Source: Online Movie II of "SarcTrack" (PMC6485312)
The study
The authors develop MatLab software that follows fluorescently tagged sarcomeres in videos of cardiomyocytes derived from human induced pluripotent stem cells (hiPSC-CMs), to measure sarcomere length, shortening and contraction and relaxation times.

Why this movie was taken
To compare cells carrying different sarcomere tags, at day 30 of differentiation, through a 100x objective. The first frame is labelled TTN-GFP (green; titin tagged at the endogenous gene, marks Z-discs). The last is labelled ACTN2-mApple (orange; delivered by lentivirus, marks Z-discs). The text also cites this movie for MYOM1-RFP (endogenous myomesin tag, marks the M-band), so a segment with that tag probably lies between; this is unsure. Clips appear one after another, one field at a time. Small clusters of 2 to 4 cells were filmed for 5 s at 30 frames per second or more, at 32-37°C. No drug is mentioned; pacing, playback speed and scale are not given.

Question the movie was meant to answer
How do the labelled sarcomeres look and move in cells with each tag, and does this differ between tags?

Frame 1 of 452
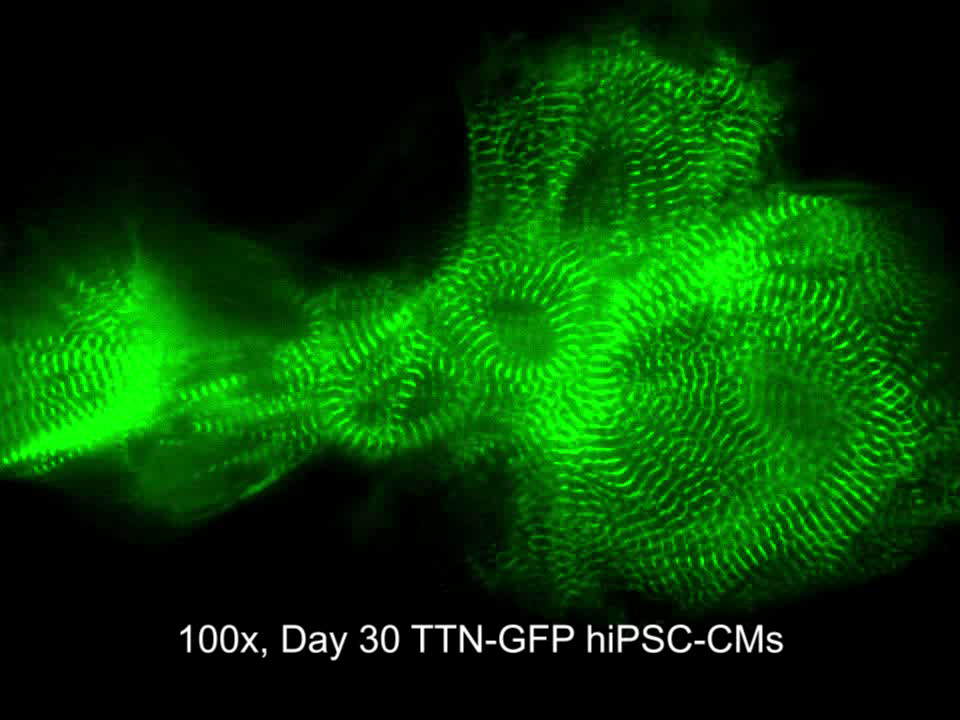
These cardiomyocytes have assembled a working contractile apparatus, seen here through titin-GFP at the Z-discs, the boundaries of each sarcomere. Titin runs from Z-disc to M-band, centring the myosin filaments and acting as a spring. In a normal beat, an action potential triggers calcium release, calcium binding to troponin frees actin for myosin, and the Z-discs are drawn together; as calcium is cleared they move apart again, helped by titin's recoil. Because the tag marks the Z-discs, their spacing directly reports sarcomere length. The experiment asks whether that motion can be followed, and whether it looks alike with other tags.

At this moment the sarcomeres are well registered, with neighbouring myofibrils aligning their Z-discs into nearly continuous stripes. The myofibrils have no single shared axis, though: they arc around dim ovals, probably nuclei, and follow the cell edges, as is common in immature, unpatterned hiPSC-CMs. Shortening in one cell will therefore point in several directions. A few thin striated myofibrils span the narrow bridge towards the neighbouring cell, where the very bright, blurred region probably reflects thicker, stacked myofibrils. One frame cannot show whether the cells are relaxed or contracting; that needs the changing Z-disc spacing.

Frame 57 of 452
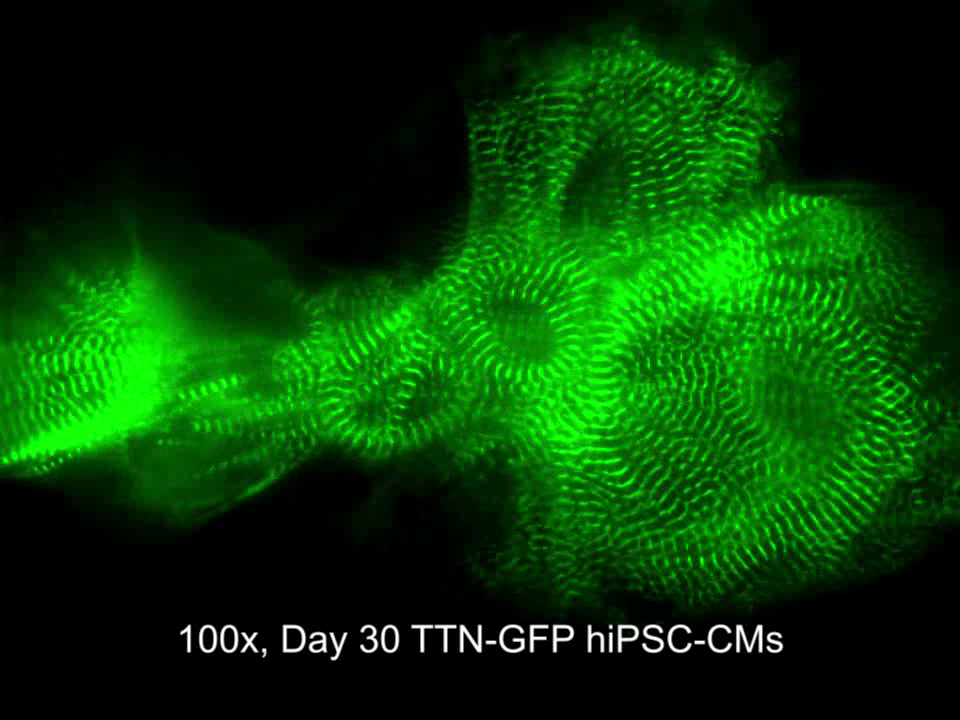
The cluster was already contracting at frame 1; it finishes that beat, relaxes, rests briefly and has just begun the next one. Z-disc spacing keeps falling after frame 1, to about 4% below rest on average and 8% in the most active patches, then recovers by about frame 40. The stripes stay still until frame 54, and at frames 55-57 they crowd together again. Frame 57 resembles frame 1 because both catch the same early phase of shortening.

Regions do not relax together. The middle region beside the bridge and the Z-disc ring around the central oval shorten hardest at first, by more than a tenth, and draw the bridge-side neighbour's near edge toward them, spreading its stripes apart. By frames 26-31 both have re-lengthened while the large cell is still shortened and pulling them toward it by about one sarcomere length, and the ring's Z-discs are briefly wider apart than at rest. In other hiPSC-CMs, single sarcomeres also overextend late in a beat while their neighbours still pull (PMC13574337).

Calcium-triggered crossbridge cycling, then calcium removal and elastic recoil, fits this sequence, although calcium is not measured. The striped pattern returns intact.

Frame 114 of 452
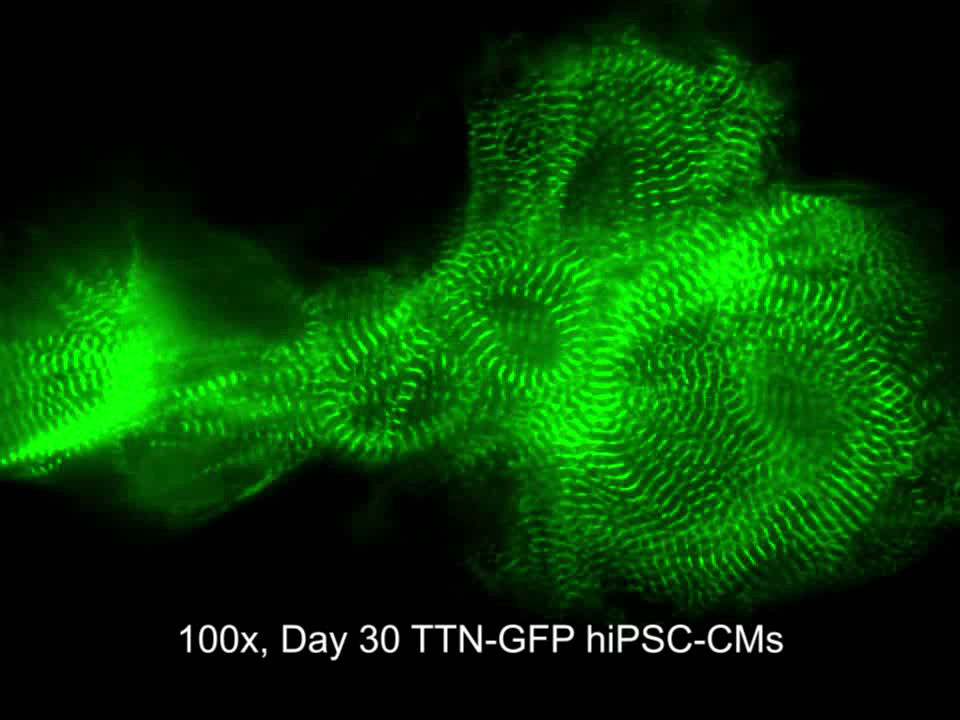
The cluster carries its second contraction through to full relaxation and is resting again by frame 114. The upper cell's edge, the middle region and the ring around the central oval are all moving from the start of this interval. The middle region and ring then stay strongly shortened until about frame 85 while being carried toward the large cell. They re-lengthen at about frames 85-97, before the large cell relaxes, and the whole cluster is still by about frame 107.

The sequence repeats the first beat in the same places, including the brief overextension of the central ring and the movement of the neighbour's edge, first toward the cluster and then slightly past its resting place. Such repetition suggests lasting regional differences in relaxation speed, strength or stiffness rather than chance. The neighbour's late return could be recoil or its own contraction.

The two relaxations are about 67 frames apart, roughly 2.2 s if playback is near 30 frames per second. Repeated frames stretch the rise of this beat, so this timing is approximate. Spontaneous pacemaking or external pacing could set the rhythm. The middle region's Z-discs are more separated than at frame 57 because these sarcomeres were then already shortening.

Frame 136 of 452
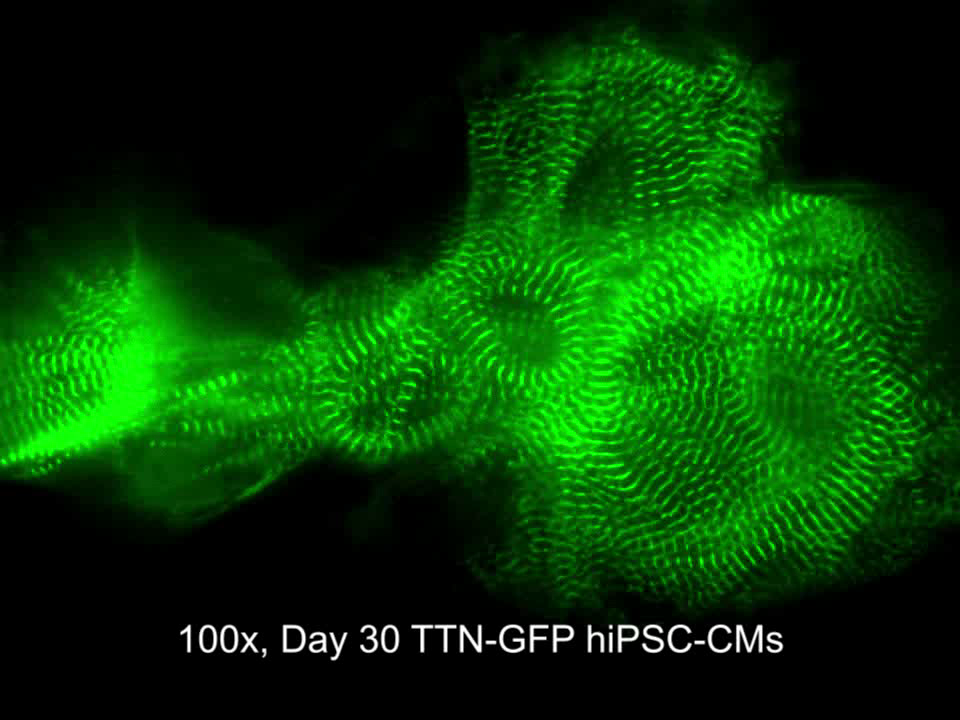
The cluster stays at rest between beats. The upper cell's free edge, the Z-disc ring around the central oval and the stripes of the large cell all hold their positions, and Z-disc spacing stays steady within about 0.3% on average. Relaxation was finished by about frame 107, so this quiet phase has lasted roughly 30 frames, about 1 s at 30 frames per second and clearly longer than the rest of about 14 frames before the second beat. Calcium is probably low, with tropomyosin covering most myosin-binding sites on actin. Resting length would then be set mainly by passive forces: titin's elasticity inside the sarcomere, balanced against the cell's attachments to the substrate and its neighbours.

The middle region also keeps its separated Z-discs and the striations running into the bridge, in the same layout as during the earlier rest. This return to one stable arrangement shows that the wider spacing is its relaxed length. It also argues against active pulling by neighbours as the cause of that spacing, because those neighbours are now still.

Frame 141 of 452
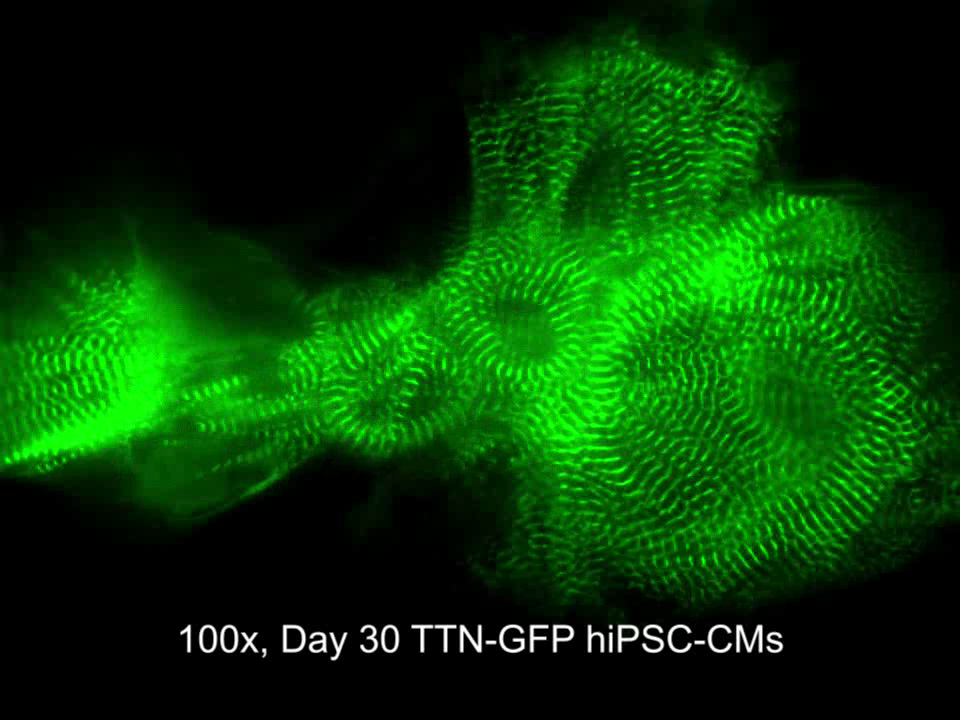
The cluster leaves its quiet phase and begins a third contraction, first visible at frame 138 throughout the cluster. The Z-discs crowd together most strongly in the middle region beside the bridge and in the ring around the central oval, where sarcomeres have shortened by about a tenth within a few frames. Because spacing falls, these sarcomeres are shortening themselves rather than only being carried along. The likely cause is a new calcium rise that exposes myosin-binding sites on actin, although calcium is not measured.

The upper cell's edge shifts along with them, and the central ring moves slightly toward the bridge. The bridge-side neighbour's near edge is pulled toward the cluster. The large cell has shortened much less so far. Onset therefore looks nearly simultaneous, while speed and strength differ between regions, probably through calcium handling, crossbridge speed or mechanical resistance.

The onset comes about 83 frames after the previous one at frame 55, roughly 2.8 s at 30 frames per second. That is longer than the interval of about 56 frames between the matching early phases at frames 1 and 57, so the rhythm is not regular, which fits spontaneous beating better than fixed pacing.

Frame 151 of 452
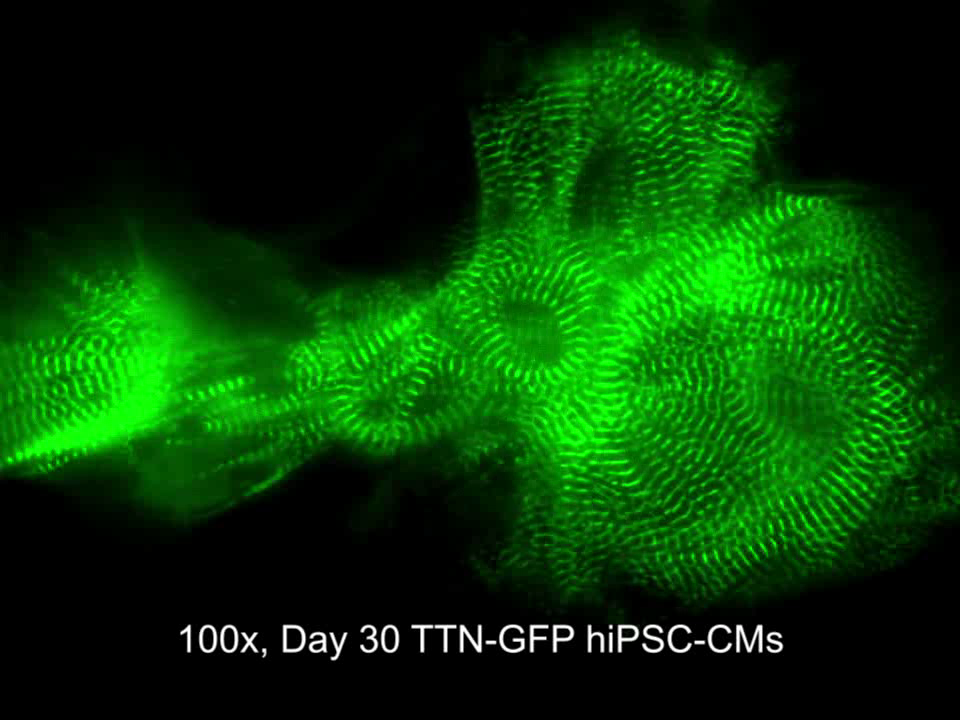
The third contraction deepens, and no region has clearly begun to relax. The middle region and the Z-disc ring around the central oval are already shortened by more than a tenth and change little further; the large cell now shortens more slowly and carries both toward itself. The central ring, which first moved a little toward the bridge, reverses and travels the other way. The bridge-side neighbour's near edge is held about two-thirds of a sarcomere length toward the cluster, while the large cell's far margin moves inward only slightly, probably because adhesions resist there. The titin-GFP stripes stay intact under this load.

This reversal fits a contest between regions that start together but develop force at different rates: the fast middle and central sarcomeres win first, and the larger, slower mass then overtakes them. Different calcium handling, crossbridge speed or amount of myofibril could set those rates. A slow spread of excitation is not needed, since shortening began almost at once everywhere. The central ring both shortens itself and is carried, so its displacement alone does not measure its own shortening.

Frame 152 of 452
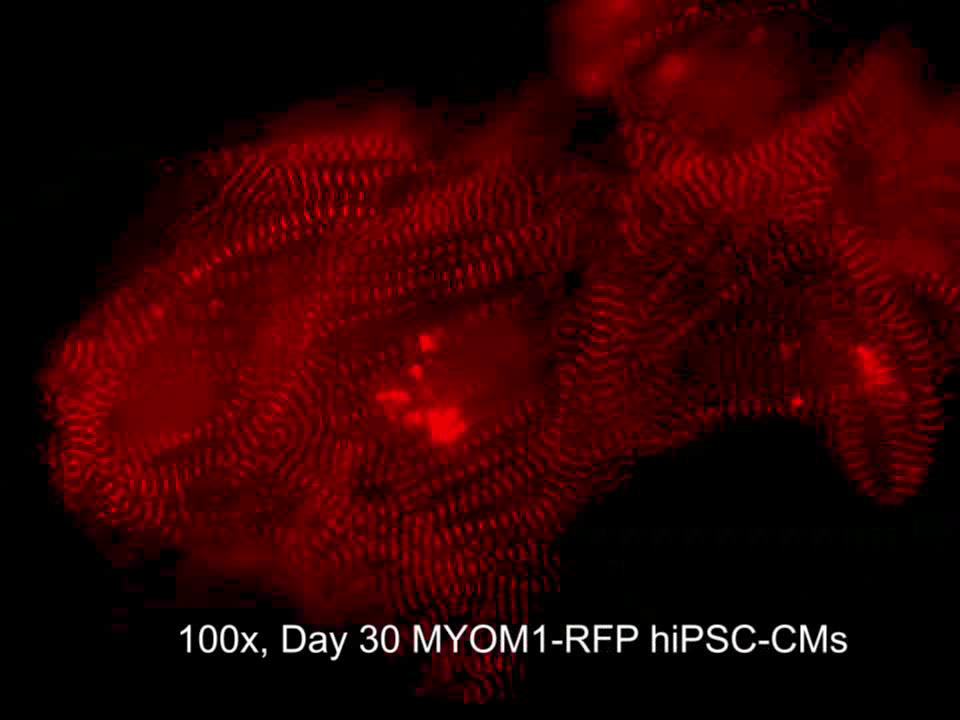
A different group of cardiomyocytes is now on view, so nothing here continues the titin-GFP beat, whose third relaxation is never seen. That clip's 151 frames match the stated 5 s filming at about 30 frames per second, which puts its last two contraction onsets about 2.8 s apart.

These cells carry myomesin-RFP, which marks the M-band at the sarcomere's centre, where myomesin crosslinks myosin filaments and binds titin. M-bands repeat once per sarcomere, so their spacing also reports sarcomere length, from the middle rather than the ends. The regular stripes show myosin filaments aligned across neighbouring myofibrils, which again run along cell edges and around ovals, probably nuclei.

The stripes stand out less from the diffuse signal, perhaps because of weaker expression, unincorporated myomesin or out-of-focus myofibrils, though compression also blurs them. Bright clumps beside one oval are probably tagged protein in lysosomes or aggregates, not sarcomeres. The beat phase cannot yet be told.

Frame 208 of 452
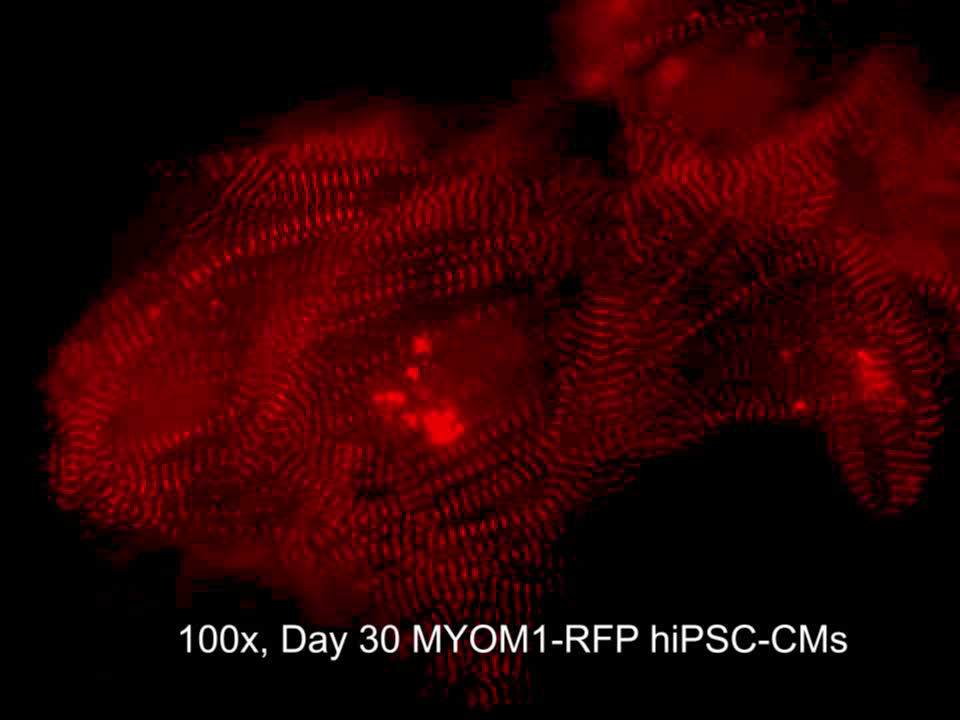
These cardiomyocytes rest and then contract. M-bands, cell edges and the bright clumps hold still through frame 191, so frame 152 was at rest and the quiet phase lasts at least 40 frames, about 1.3 s at 30 frames per second. Contraction starts at frame 192. Myomesin-RFP stripes draw closer by about 2% on average and 7% in the most active patches, as expected when crossbridges pull Z-discs inward and shorten the distance between neighbouring M-bands.

The regions take turns. The large cell's far end is pulled inward first, by about half a sarcomere length by frame 196. It then moves back almost to its starting place by frame 208, while the bright clumps are drawn toward it and the rest of the cluster stays contracted. Early relaxation of the far end, or stronger late shortening nearer that margin, could cause this reversal.

The thin region joining the cells and the adjoining lobe move away from the upper cell, the lobe by about three-quarters of a sarcomere length, and the gap there widens. The thin region's own shortening is small, so it is probably being pulled by stronger neighbours. The clumps shift with little change in shape, fitting passive cargo. M-bands stay aligned, so myosin filaments remain in register under load.

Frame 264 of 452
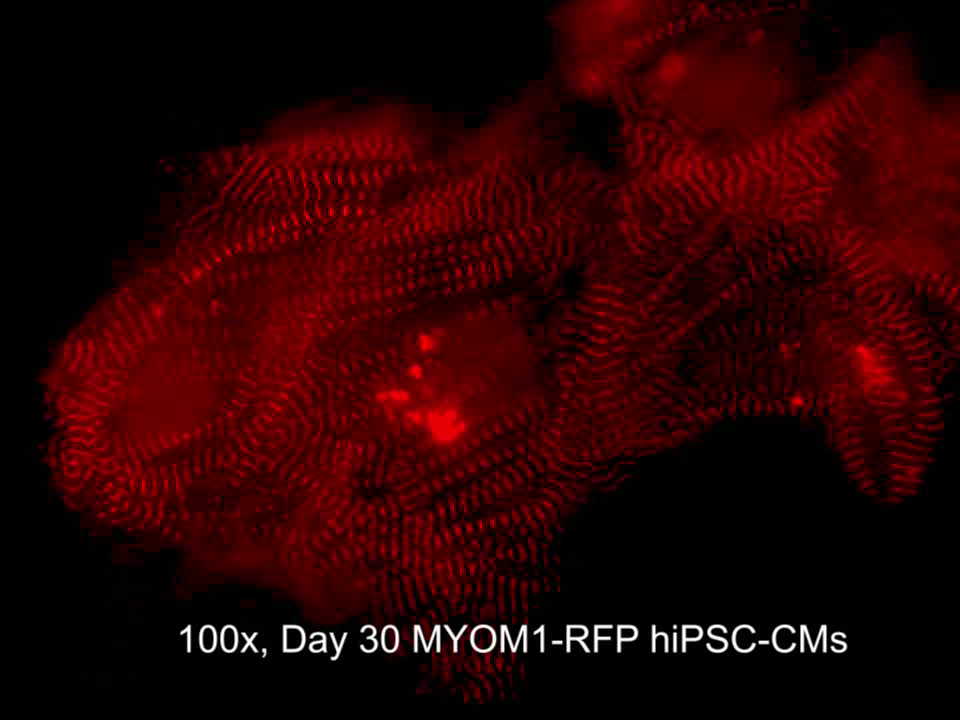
These cardiomyocytes finish the contraction and return to rest. The pull on the thin joining region eases mostly between frames 220 and 232. Its free edge and the adjoining lobe move back toward the upper cell and the bright clumps in the large cell return, all with little movement after about frame 240. The large cell's far end, already back near its starting place, first bulges slightly outward past it around frames 217-222 and then settles, showing again that regions relax out of step. Calcium removal probably lets crossbridges detach, while titin and the stretched attachments restore the shape. Because the thin region recovers together with its neighbours, the view that they had been pulling it gains support.

Myomesin-RFP spacing returns to its resting value and the M-bands keep their pattern, so the thick-filament lattice survives the beat. The whole contraction and relaxation takes about 1.5 s at 30 frames per second.

From onset at frame 192, no second beat appears for 72 frames, about 2.4 s. That is still shorter than the last interval between beats in the titin-GFP cluster, so a slower rhythm cannot yet be claimed.

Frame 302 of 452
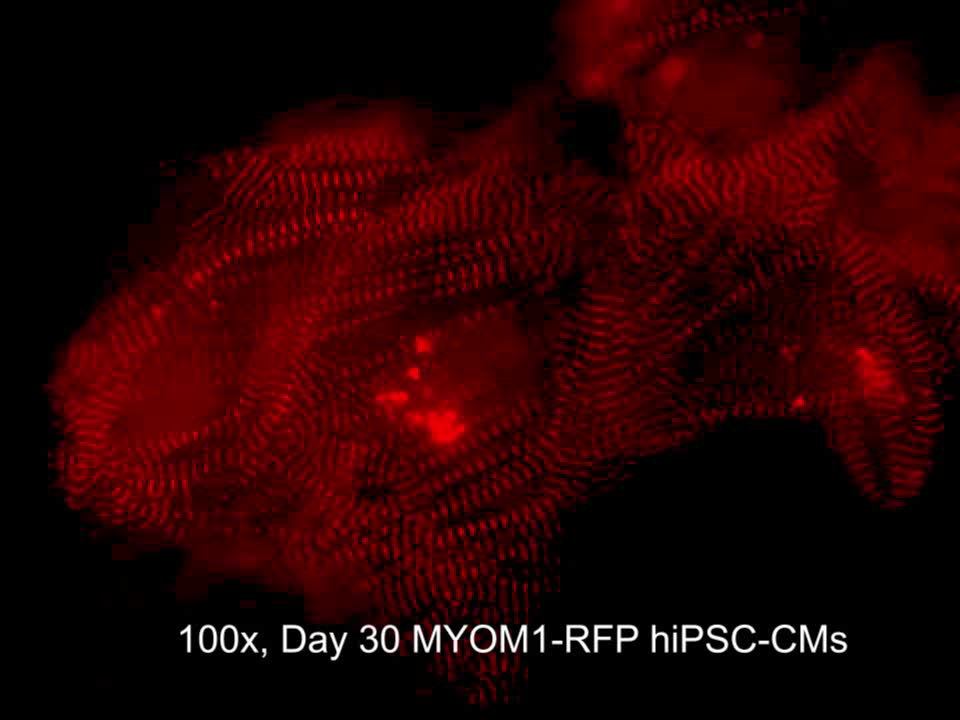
These cardiomyocytes rest for most of the interval and then begin a second contraction. M-bands, cell edges and clumps hold still through frame 296, so the quiet phase since about frame 240 lasts some 56 frames, about 1.9 s at 30 frames per second. Contraction starts at frame 297. By frame 302, the large cell's far end is drawn inward by about half a sarcomere length, and the myomesin-RFP stripes around its oval there blur and look more crowded. The central clumps barely move, so the tissue between them shortens rather than the whole cell sliding. A calcium rise that switches on crossbridges is the likely cause. The gap beside the upper cell also widens and the side lobe moves away again, repeating the first beat's pattern, as expected if the same mechanical imbalance recurs.

Onsets at frames 192 and 297 lie 105 frames apart, about 3.5 s, so these cells beat more slowly than the titin-GFP cluster, whose last two onsets were about 2.8 s apart. Different pacemaker activity, temperature or pacing could explain this; one cluster cannot implicate the tag.

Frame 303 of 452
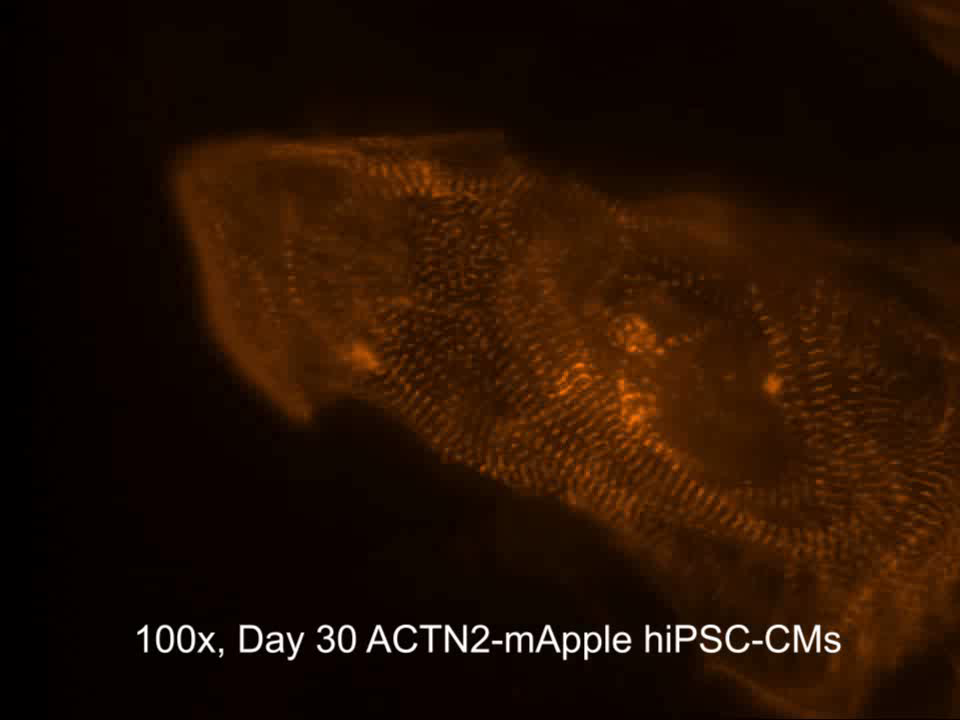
A third group of cardiomyocytes is now on view, so the myomesin-RFP cells' second contraction is cut off before it relaxes. These cells carry lentiviral ACTN2-mApple. Alpha-actinin-2 crosslinks actin filaments of opposite polarity at the Z-disc, so the label again marks sarcomere ends, as titin-GFP did, but comes from an added gene copy rather than the endogenous one.

Sarcomeres are well ordered along the lower side of the large cell and around its dark oval, probably the nucleus, where Z-discs form regular short stripes. The cell's blunt free end is different: its signal is mostly diffuse, with a smooth edge and only a few rows of dots. It probably holds few mature myofibrils, with alpha-actinin in soluble form, non-striated actin bundles or early Z-bodies, though defocus could also hide stripes. Clumps beside the oval may be excess tagged protein or overlapping Z-discs. The beat phase cannot yet be told.

